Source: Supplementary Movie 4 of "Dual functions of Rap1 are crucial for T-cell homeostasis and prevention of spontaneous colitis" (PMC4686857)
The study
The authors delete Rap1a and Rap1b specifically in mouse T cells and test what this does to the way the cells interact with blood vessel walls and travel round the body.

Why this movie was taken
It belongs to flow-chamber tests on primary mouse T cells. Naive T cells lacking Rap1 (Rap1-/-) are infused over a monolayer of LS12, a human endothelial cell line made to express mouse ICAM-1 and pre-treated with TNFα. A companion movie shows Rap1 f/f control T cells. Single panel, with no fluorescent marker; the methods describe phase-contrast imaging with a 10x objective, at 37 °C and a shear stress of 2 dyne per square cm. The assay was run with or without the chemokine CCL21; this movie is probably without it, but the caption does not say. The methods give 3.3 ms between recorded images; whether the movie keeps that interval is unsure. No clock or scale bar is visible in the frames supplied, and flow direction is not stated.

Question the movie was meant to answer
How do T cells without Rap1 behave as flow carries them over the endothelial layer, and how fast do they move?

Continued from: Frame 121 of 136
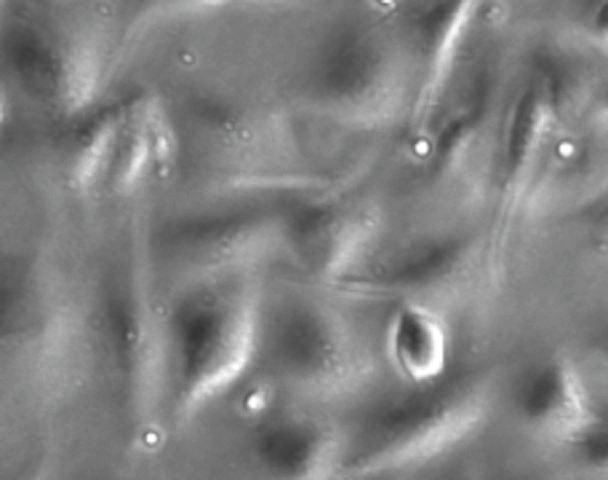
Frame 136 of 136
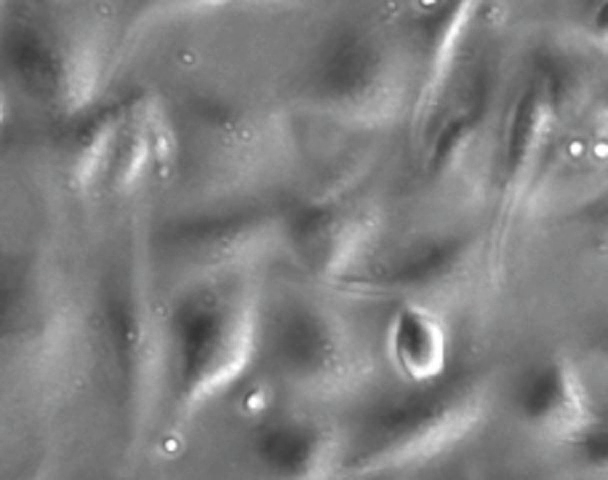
Rolling remains the visible pattern for Rap1-deficient T cells as the movie ends, with bonds still failing and re-forming separately in each. The cell past the upstream folds stretches as it breaks away from the ridge foot and averages two diameters per frame for three frames. It crosses the next ridge foot, where two earlier cells were held, without slowing, then brakes to about 0.35 and finally 0.15. It ends just behind the cell that slowed there earlier. Shelter, dense ligand or crowding could explain that shared site, but a ridge clearly does not hold every cell.

The leading cell covers about two diameters with a stall of two to three frames. The most upstream cell more than doubles its pace late on, while still creeping, so a flow change fits poorly. A cell partly out of view at the lateral edge slows and then stands still for the last five or six frames, too briefly to call arrest. The fixed cell never moves, and free cells pass uncaught.

L-selectin remains the likeliest main rolling receptor, with LFA-1 and α4 integrins in support, as in other work (PMC10399222). In the companion movie only two control T cells roll, each at nearly one diameter per frame, so losing Rap1 seems to make rolling commoner and slower.

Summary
Naive T cells lacking Rap1 roll on the endothelium because short-lived bonds repeatedly catch and release them under flow. From frame 1 to 136 about ten cells roll, averaging roughly 0.25–0.7 cell diameters per frame, and the slowest about 0.07. Unattached cells cover from nearly 3 to about 15. Grip can form under full flow: cells attach at or near the large rounded cell around frames 16–19 and 75–79, and one that tears loose at frame 79 is caught on open floor by 83. Holds also fail. The slowest roller slips around frame 93 and regrips by 98, a near-stalled cell at the lateral edge jumps free at frame 88, and cells held at ridges come free (frames 33, 70–75, 114). Step-to-step speeds of rollers tracked together show no overall correlation, and free cells keep pace (frame 112), so local bond turnover, not flow, probably dominates. The one cell that never moves has a counterpart at the same spot in the control movie, so it is not evidence of arrest here.

Frame times are uncertain. At 3.3 ms the movie lasts 0.45 s, but near-wall flow suits roughly 25–35 ms per frame, or about 4 s.

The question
Largely answered for this field. Rap1-deficient T cells tether, roll unevenly and recapture, but none visibly arrests for long or spreads; one at the lateral edge, partly out of view, stands still for the last five or six frames. Assuming 25–35 ms per frame and cells 6–7 µm wide, rollers move very roughly 45–195 µm/s and the slowest 10–20 µm/s, about four to eleven times slower than the slowest free cell for the typical ones. The companion movie shows the same patch of endothelium with a similar number and length of free-flow streaks, so supply and flow look matched. There only two control T cells roll, at about 0.95 diameters per frame, against a median near 0.4 here, and neither stops. Loss of Rap1 thus goes with more and slower rolling. That agrees with other work in which Rap1-GDP restrains rolling through LOK and ERM phosphorylation (PMC7413538), though no molecule is reported in these frames. Because neither control roller arrests either, this pair cannot test Rap1's role in arrest. Two control rollers in one field are few, and selectins cannot be separated from LFA-1.

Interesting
First, the slowest roller returns to its old creep after slipping (frames 93–98). It could carry more receptors or follow a ligand-rich track. I am confident of the behaviour, not the cause. Sorting cells by L-selectin or LFA-1 level, or mapping ICAM-1 beneath tracks, would test this.

Second, endothelial relief may shape capture and rolling. The rounded body brakes two incoming cells, and three cells sharing one lane all slow at the same ridge foot (frames 49–58, 83–88, 121). Yet the next ridge foot holds two of them and the third crosses at full speed (frames 126–129), and along the whole lane their slow sites coincide no better than chance might allow. Confidence is low to moderate: flow shelter, larger contact and denser ligand all fit. Flat ICAM-1 substrates, inert microridges and flow reversal could separate them.

Third, a detached cell is recaptured within about four frames (79–83), so it probably stays close enough to the wall to rebind. Membrane tethers could help, and in neutrophils breaking one makes the cell jump forward (PMC4928115), but none is visible here. Confidence in the recapture is high, in mechanism low. Blocking L-selectin or LFA-1 separately, with high-speed membrane imaging, would test it.

